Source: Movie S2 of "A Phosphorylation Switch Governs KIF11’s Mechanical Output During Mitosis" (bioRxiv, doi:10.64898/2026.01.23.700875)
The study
KIF11 (Eg5, kinesin-5) crosslinks and slides spindle microtubules. Src-family kinases phosphorylate tyrosines in its motor domain, including Y211. The authors test the role of Y211 with a phospho-mimetic mutant (Y211E) and a non-phosphorylatable mutant (Y211F), using purified motors and human cells.

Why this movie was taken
It shows fluorescence recovery after photobleaching (FRAP) in live mitotic RPE1 cells. The single grey channel is KIF11 tagged with monomeric Emerald GFP (mEm), siRNA-resistant and induced with doxycycline for about 24 h. Six cells are shown. Top row: wild type; middle row: Y211E; bottom row: Y211F. Left column: control siRNA; right column: KIF11 siRNA, which depletes the endogenous motor. Cells were imaged every 250 ms for about 5 s, bleached with a 200 ms pulse of a 405 nm laser in a circle 0.7 µm across on the spindle, then imaged for about 20 s. The printed clock runs from 0.00 to 25.25 (seconds). Scale bar 5 µm.

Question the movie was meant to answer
How does KIF11 fluorescence on the spindle change after bleaching, and does this differ between the three constructs and the two siRNA treatments?

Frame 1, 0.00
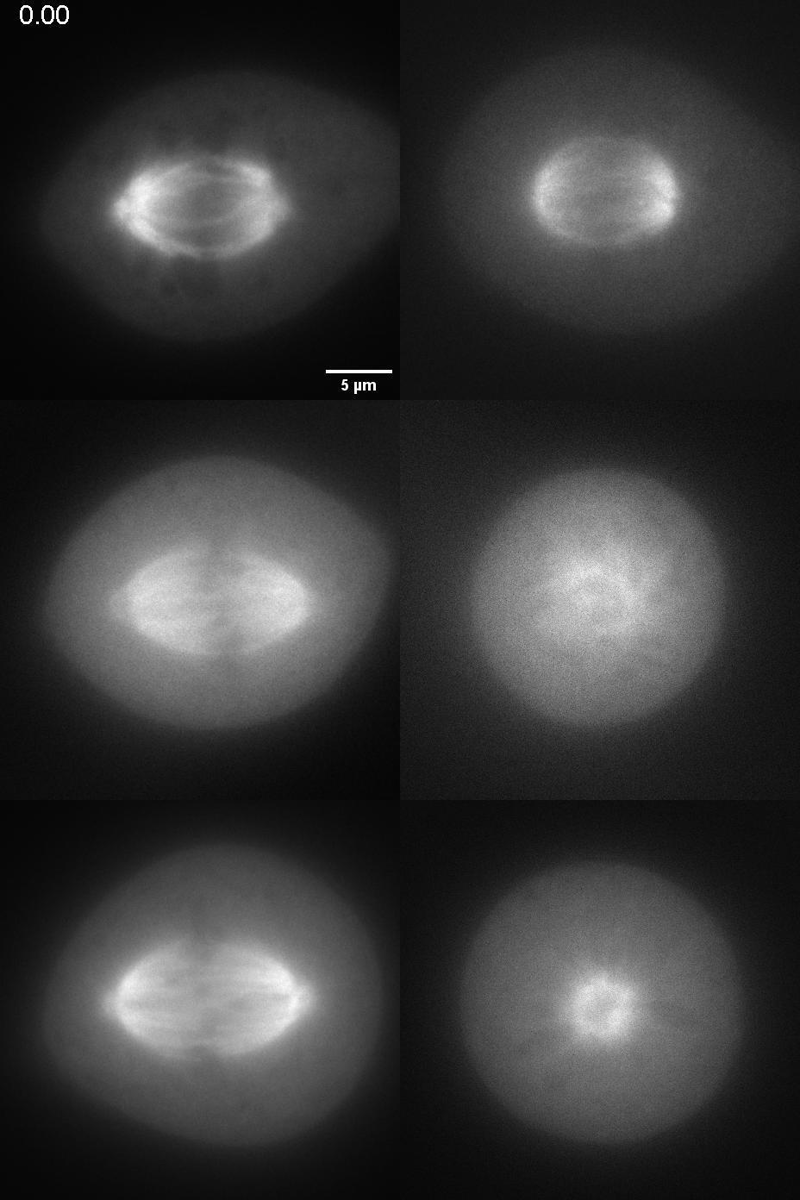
KIF11 is a four-headed motor that, from other work, crosslinks antiparallel spindle microtubules and walks toward their plus ends, pushing the two poles apart. Without enough of this force, centrosomes stay together and a monopolar spindle forms. Motors also exchange between microtubules and a cytoplasmic pool, and bleaching a small patch will test that exchange: dark motors must leave and fluorescent ones arrive for the signal to return.

Before bleaching, the six cells already differ. Wild-type mEm-KIF11 decorates bipolar spindles in both siRNA conditions, nearly three times brighter than the cytoplasm, so here the tagged motor appears to support bipolarity when the endogenous one is depleted. With endogenous KIF11 present, mutant spindles are also bipolar but stand out less (about 2.5-fold for Y211F, 2.1-fold for Y211E), suggesting larger unbound fractions. After depletion, Y211F gathers in a compact central ring, probably a monopolar spindle, although a bipolar spindle seen end-on could look similar. Y211E is more diffuse, but still enriched in a broad central zone with faint fibres between dark, chromosome-like bodies, so some of it probably binds microtubules. Weak binding could explain a failure to separate poles in that cell. For Y211F, one cell cannot show a defect: in the paper's monastrol-washout movie, the depleted cell in what appears to be the Y211F position does become bipolar within about 10 minutes.

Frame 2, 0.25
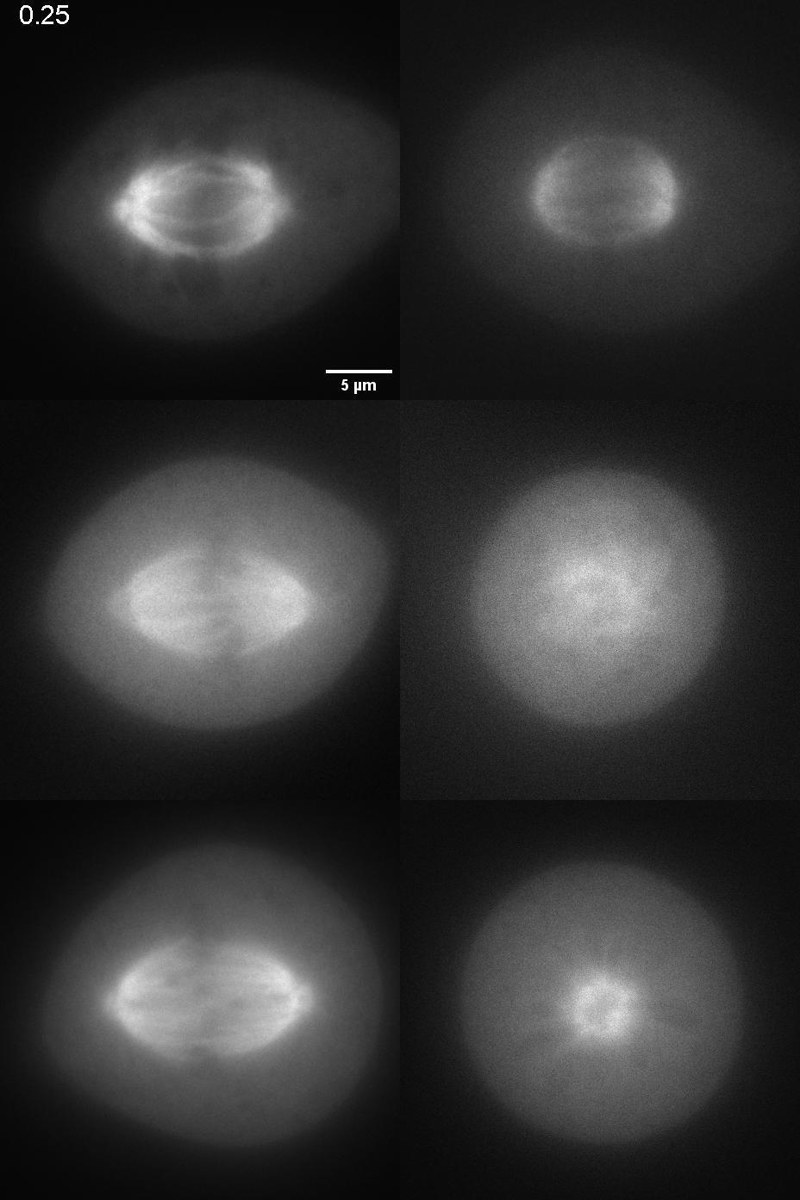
The motors are still in their pre-bleach steady state: all six cells keep the KIF11 distribution they had a quarter of a second earlier, with four bipolar spindles, the Y211F central ring and the mostly diffuse Y211E cell unchanged in layout.

Every cell dims a little between these frames, by about 2–9%, and wild type depleted of endogenous KIF11 loses about 27%, on the spindle and in the surrounding cytoplasm together. Motors leaving microtubules would lower the spindle signal while feeding the soluble pool, and degradation is far too slow for 250 ms, so this is not a change in binding. GFP tags are known to enter a reversible dark state when imaging begins, giving a fast first drop before slower permanent bleaching (PMC4169462), and this probably contributes; an illumination change may add to the larger fall in the one cell. Recovery in each bleached patch must therefore be judged against the rest of the same cell.

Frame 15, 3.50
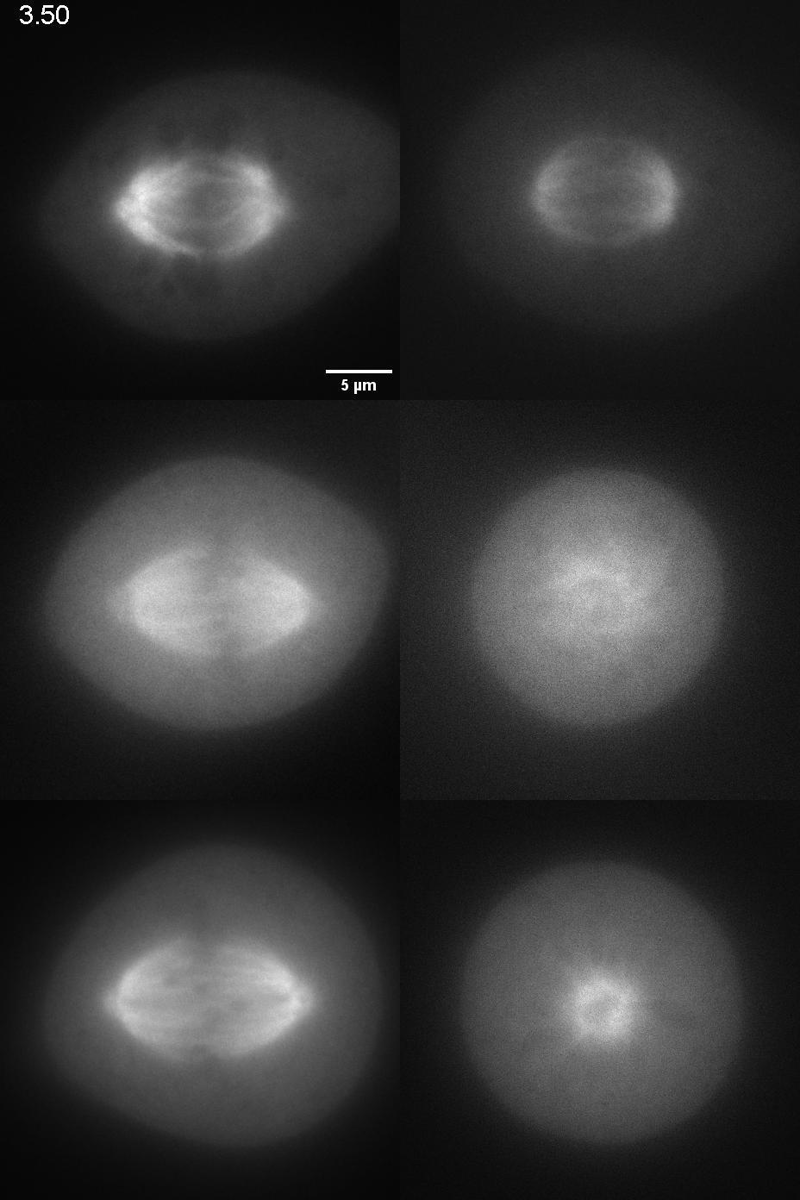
The spindles hold their pre-bleach steady state for another three seconds: no bleached patch has appeared, the four bipolar cells keep their pole spacing to within about 0.3 µm, and the Y211F ring and mostly diffuse Y211E cell keep their layouts. Steady fluorescence does not mean static motors. In vitro, Xenopus Eg5 moves microtubules at about 1.8 µm per minute (PMC2592692), so walking would carry a motor about 0.1 µm here, and balanced binding and release would leave the pattern unchanged. Only the bleach can expose that turnover.

Around the Y211F ring, faint fibres project outward between darker sectors, probably astral microtubule bundles carrying motor and chromosomes excluding it, which fits a monopolar array.

In wild type depleted of endogenous KIF11, mEm-KIF11 falls by roughly another tenth on spindle and cytoplasm alike, with brief rises along the way, while the mutant cells hold almost level after their early drop. The shared loss argues against motor release; its reversals suggest fluctuating illumination or reversible dark states as well as bleaching.

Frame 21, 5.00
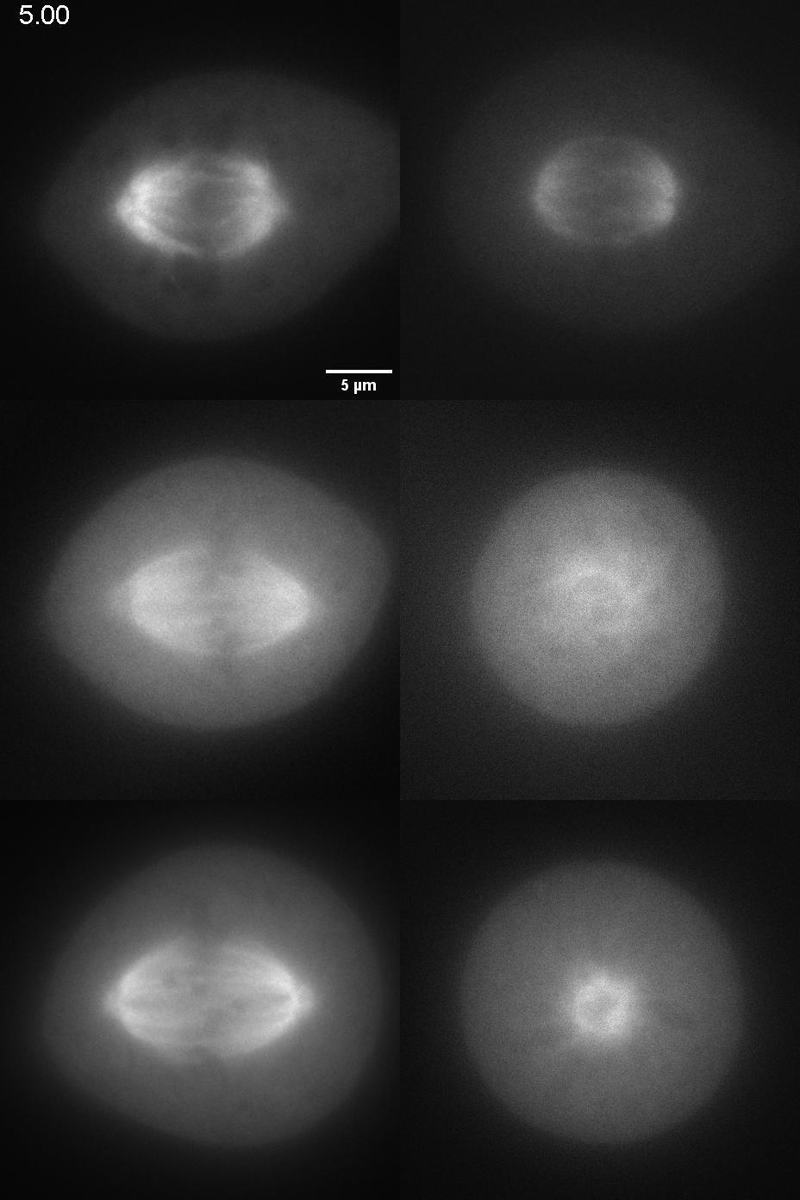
KIF11 remains at steady state up to what should be the end of the pre-bleach baseline: no dark patch has appeared, and pole spacing, the Y211F ring and the mostly diffuse Y211E cell show no clear change. Over 1.5 s, each motor population therefore shows no net redistribution, which sets the reference for recovery but still says nothing about exchange rates.

In the wild-type control cell, small dark zones beside the spindle change slightly in position and contrast. These are probably chromosomes or other bodies that exclude motor, shifting or moving through focus, rather than KIF11 being released.

Wild-type motor in the depleted cell is again slightly dimmer, by a few percent in spindle and cytoplasm together, without loss of its polar enrichment.

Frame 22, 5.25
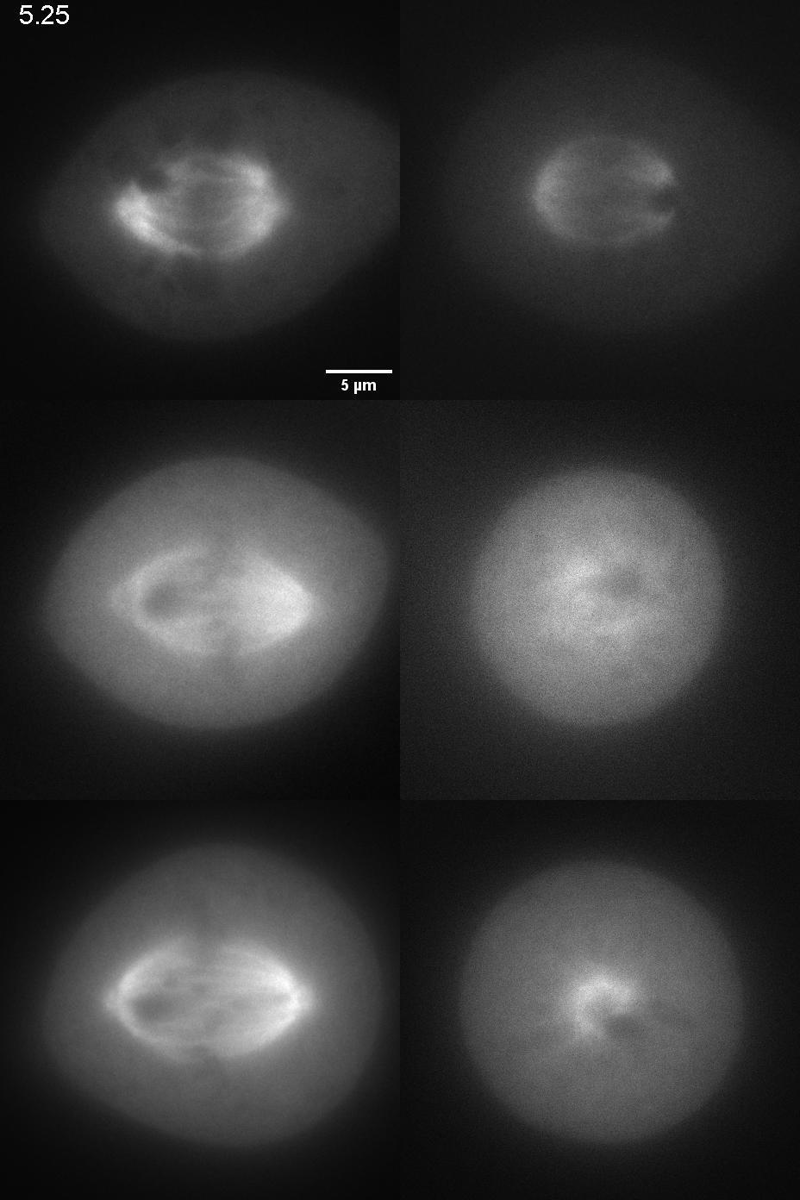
The bleach pulse has now destroyed mEm fluorescence on part of each spindle. Many of those motors are probably still bound but dark, so this is not KIF11 release. Poles and unbleached fibres hold their positions, with no sign that the pulse severed or collapsed a spindle.

Wild-type motor leaves a sharp gap beside one pole in the control cell and at a pole in the depleted cell, falling to about 35% of its earlier level relative to the rest of the cell. The mutants keep more signal: about 50% where the Y211F ring becomes a C, and close to 60% in the other three, including depleted Y211E, whose dip is as deep as those in the control-siRNA mutants. The patches are about 2.5–3.5 µm across, far wider than the nominal 0.7 µm, from out-of-focus bleaching, exchange during the pulse, or both. Shallower mutant holes may mean a more mobile pool refilled during the pulse, but more out-of-focus cytoplasm would also do it.

The rest of each mutant cell brightens by about 8–11% at the same moment, on spindle and cytoplasm alike, returning to about its first-frame level; wild type barely does. No new motor can arrive that fast, so the violet pulse probably revived tags resting in a reversible dark state.

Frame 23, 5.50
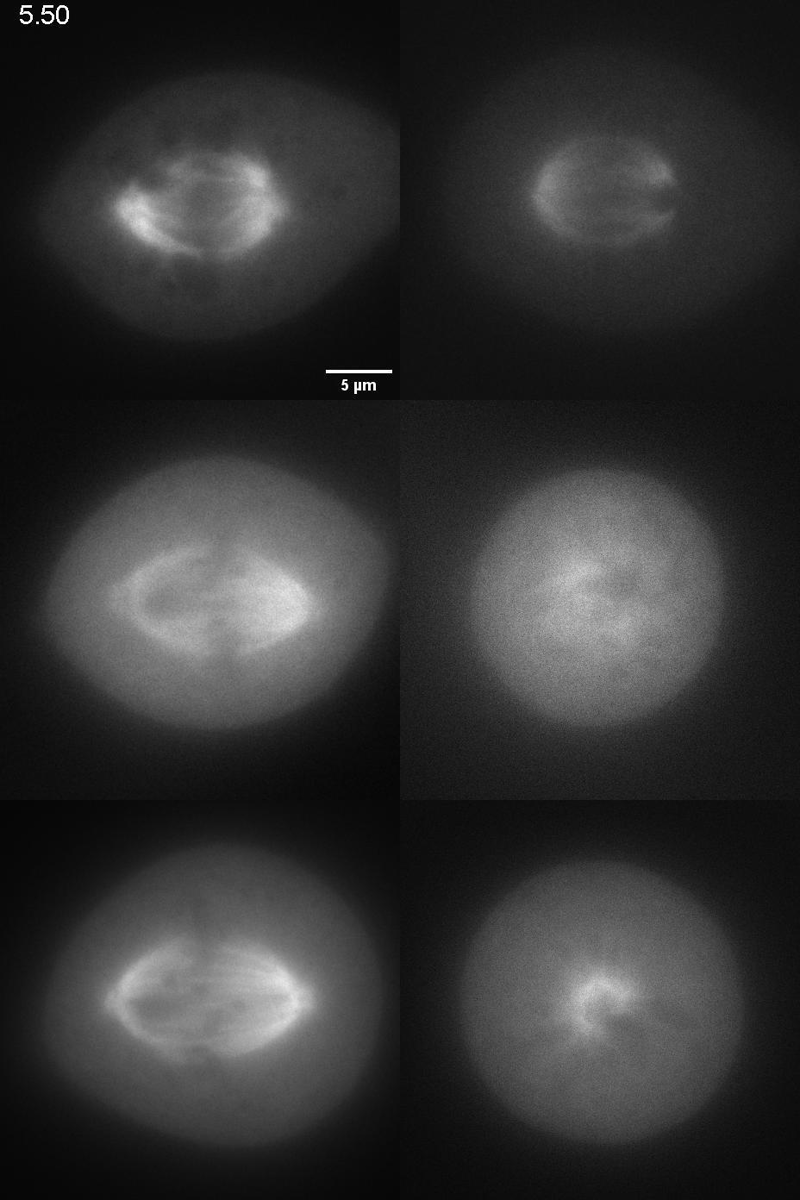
Fluorescent KIF11 begins to re-enter the bleached zones, though within 250 ms the change is small and every hole is still plain. Relative to the rest of the cell, patch signal rises by about 3–7 percentage points, most in the two control-siRNA mutant cells, where the holes also soften and spread along the spindle. Wild type keeps distinct gaps, and the Y211F ring stays C-shaped.

Part of even this gain is not motor arriving. The brief brightening that the pulse caused in the mutant cells has largely faded, so their surroundings darken toward the patch. Patch signal itself rises clearly only in the control Y211E and control wild-type cells, and is almost flat in the other mutants.

Walking would move motors only about 10 nm, so real filling this early is probably soluble KIF11 diffusing in, perhaps with rapid rebinding. Reversible dark states of GFP tags can also mimic a fast recovery phase (PMC4169462). Some of the bleached molecules were probably soluble too, so neither the depth nor this first step ranks turnover rates.

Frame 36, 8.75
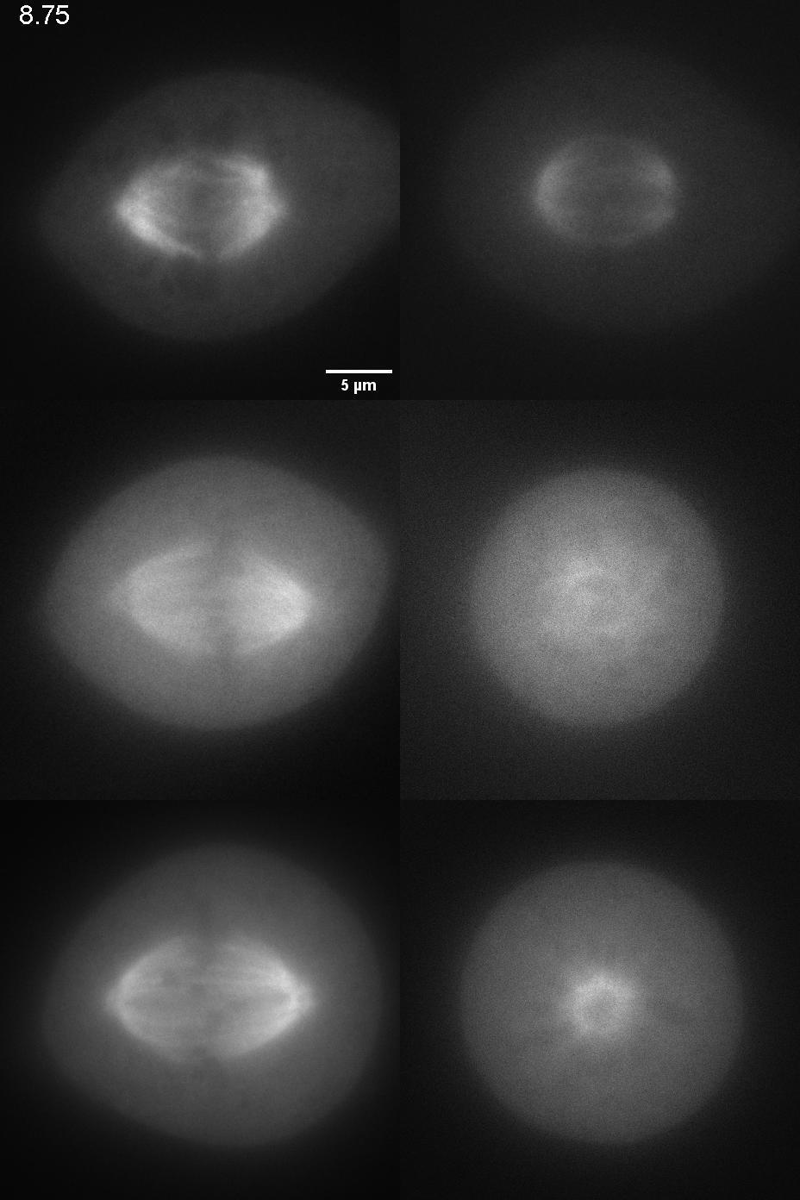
KIF11 is exchanging on its microtubules within seconds, but not equally in the two groups. Measured against the rest of each cell, 3.5 s after the pulse wild-type patches have regained about 41–48% of the lost signal, and the mutants about 53–68%, with control Y211E furthest along. Walking would cover only about 0.1 µm in this time, so dark motors are probably unbinding while fluorescent ones bind from the soluble pool.

The dark zones also spread as they fill. In control Y211E the bleached zone widens through its whole half-spindle and stops near the equator, leaving that half about 13% dimmer relative to the other; Y211F spreads similarly with a softer limit. Bleached motors are therefore probably released and rebound nearby, sharing the deficit within one half-spindle, rather than mixing at once with the whole cell. The Y211F ring goes from an open C at 6 s to a near-complete ring by 7.5–8.75 s, and the wild-type gaps narrow but stay dim.

Slower wild-type recovery suggests longer binding, but patch depth, position and soluble fraction differ in these single cells. In control-siRNA cells, mutants may also share tetramers with endogenous KIF11.

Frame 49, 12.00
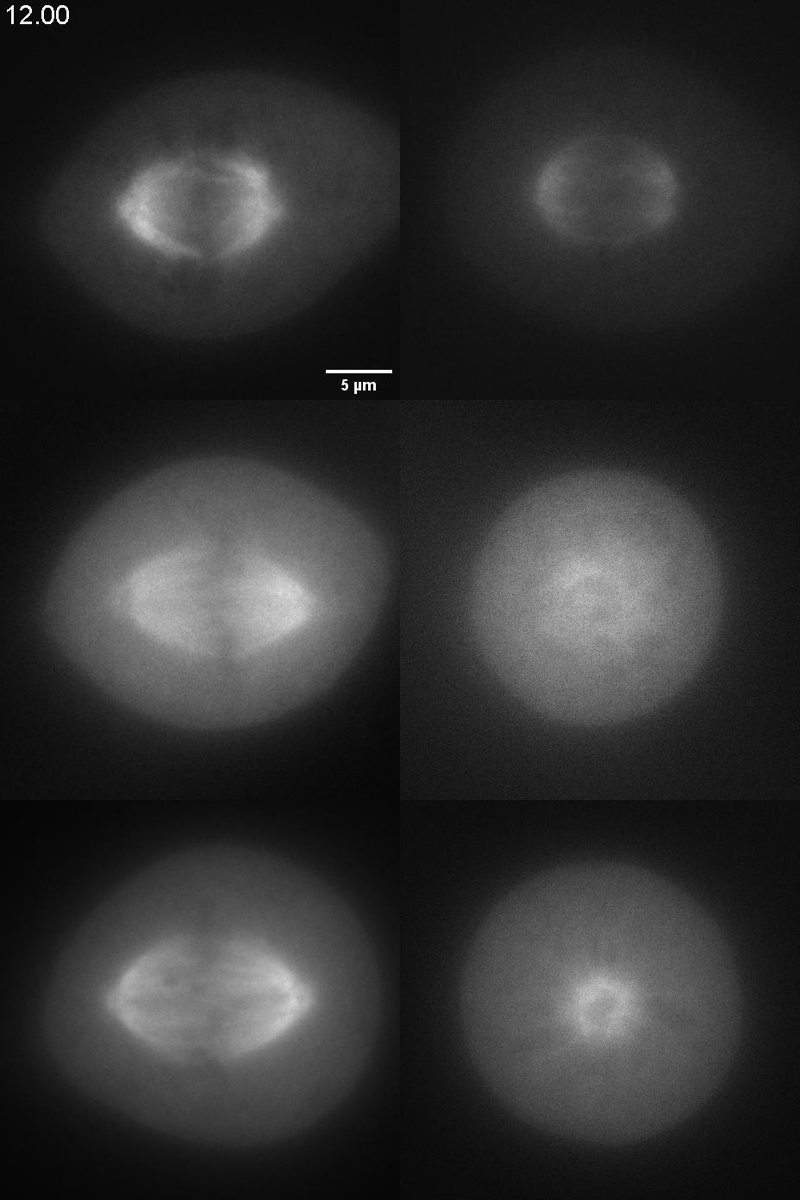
KIF11 exchange is slowing but not finished. About 7 s after the pulse no sharp-edged patch stands out, yet relative to the rest of each cell the patches have regained only about 55–63% of the lost signal in wild type and 68–78% in the mutants. The deficit is now broad: the bleached half-spindle is still about 10% dimmer relative to its partner in control Y211E and Y211F, 14% in control wild type and 19% in depleted wild type, where the bleached pole remains visibly weaker. Bleached motors are thus probably lingering near where they were bleached, by rebinding.

The Y211F ring is closed again. That refilling argues against motor locked rigidly onto microtubules in this cell. In depleted Y211E the patch has regained about three quarters of its loss.

The wild-type control spindle is becoming shorter, by about 0.5 µm or more since the start, with both ends drawing in, so pole spacing is not constant there.

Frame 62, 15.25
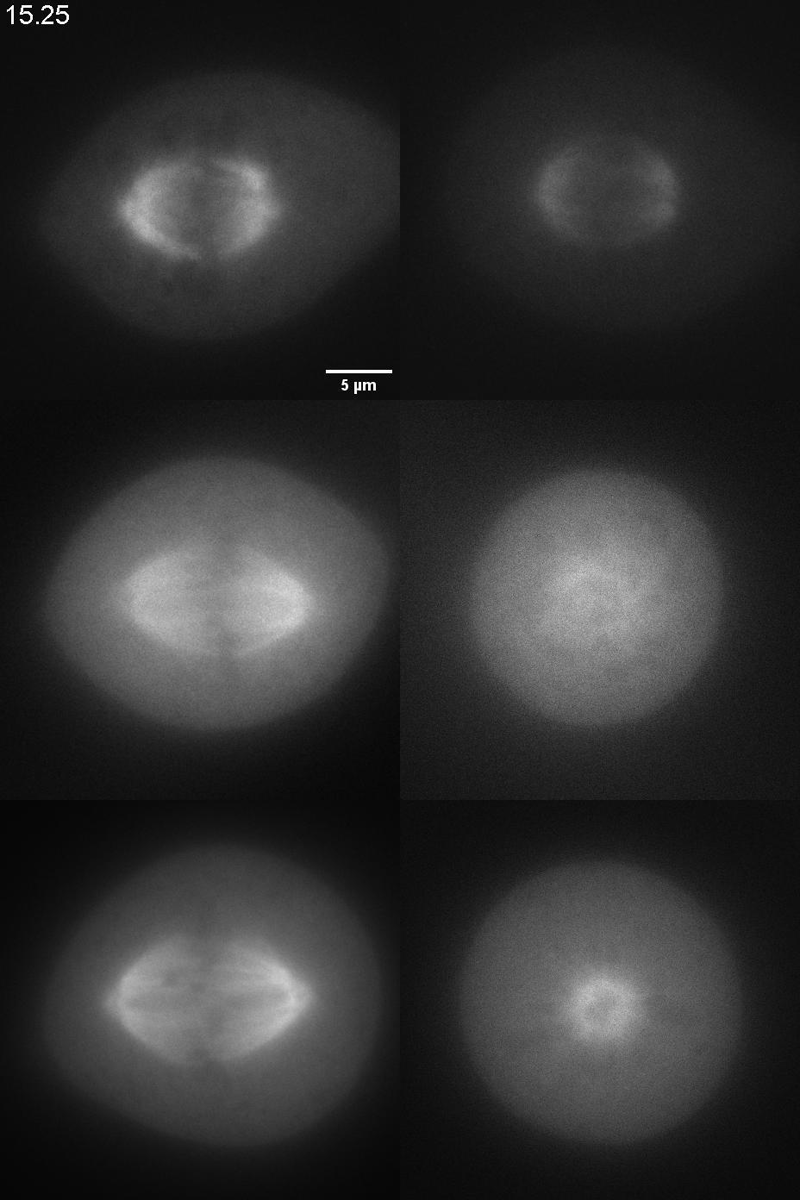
KIF11 keeps exchanging at a slower pace. Between 12.00 and 15.25 the patches gain several more points relative to the rest of their cells, reaching about 63–71% of the lost signal in wild type and 75–82% in the mutants, so this is a slow tail of recovery. Each construct keeps its pattern: the Y211F ring stays closed and depleted Y211E stays mostly diffuse around its weak central array.

The wild-type control spindle continues to shorten slightly, while the mutant spindles keep their length within about 0.1 µm. In the same wild-type cell, motor on the fibres crossing the equator becomes sparser. Both could come from the spindle tilting or drifting out of focus as well as from microtubule or motor loss.

Wild-type signal in the depleted cell holds level to about 13.5 s, then drops by roughly an eighth within a second, in spindle and cytoplasm together. A step shared by bound and soluble motor is probably a change in illumination on top of bleaching, not motor release, and must be corrected for before recovery is read.

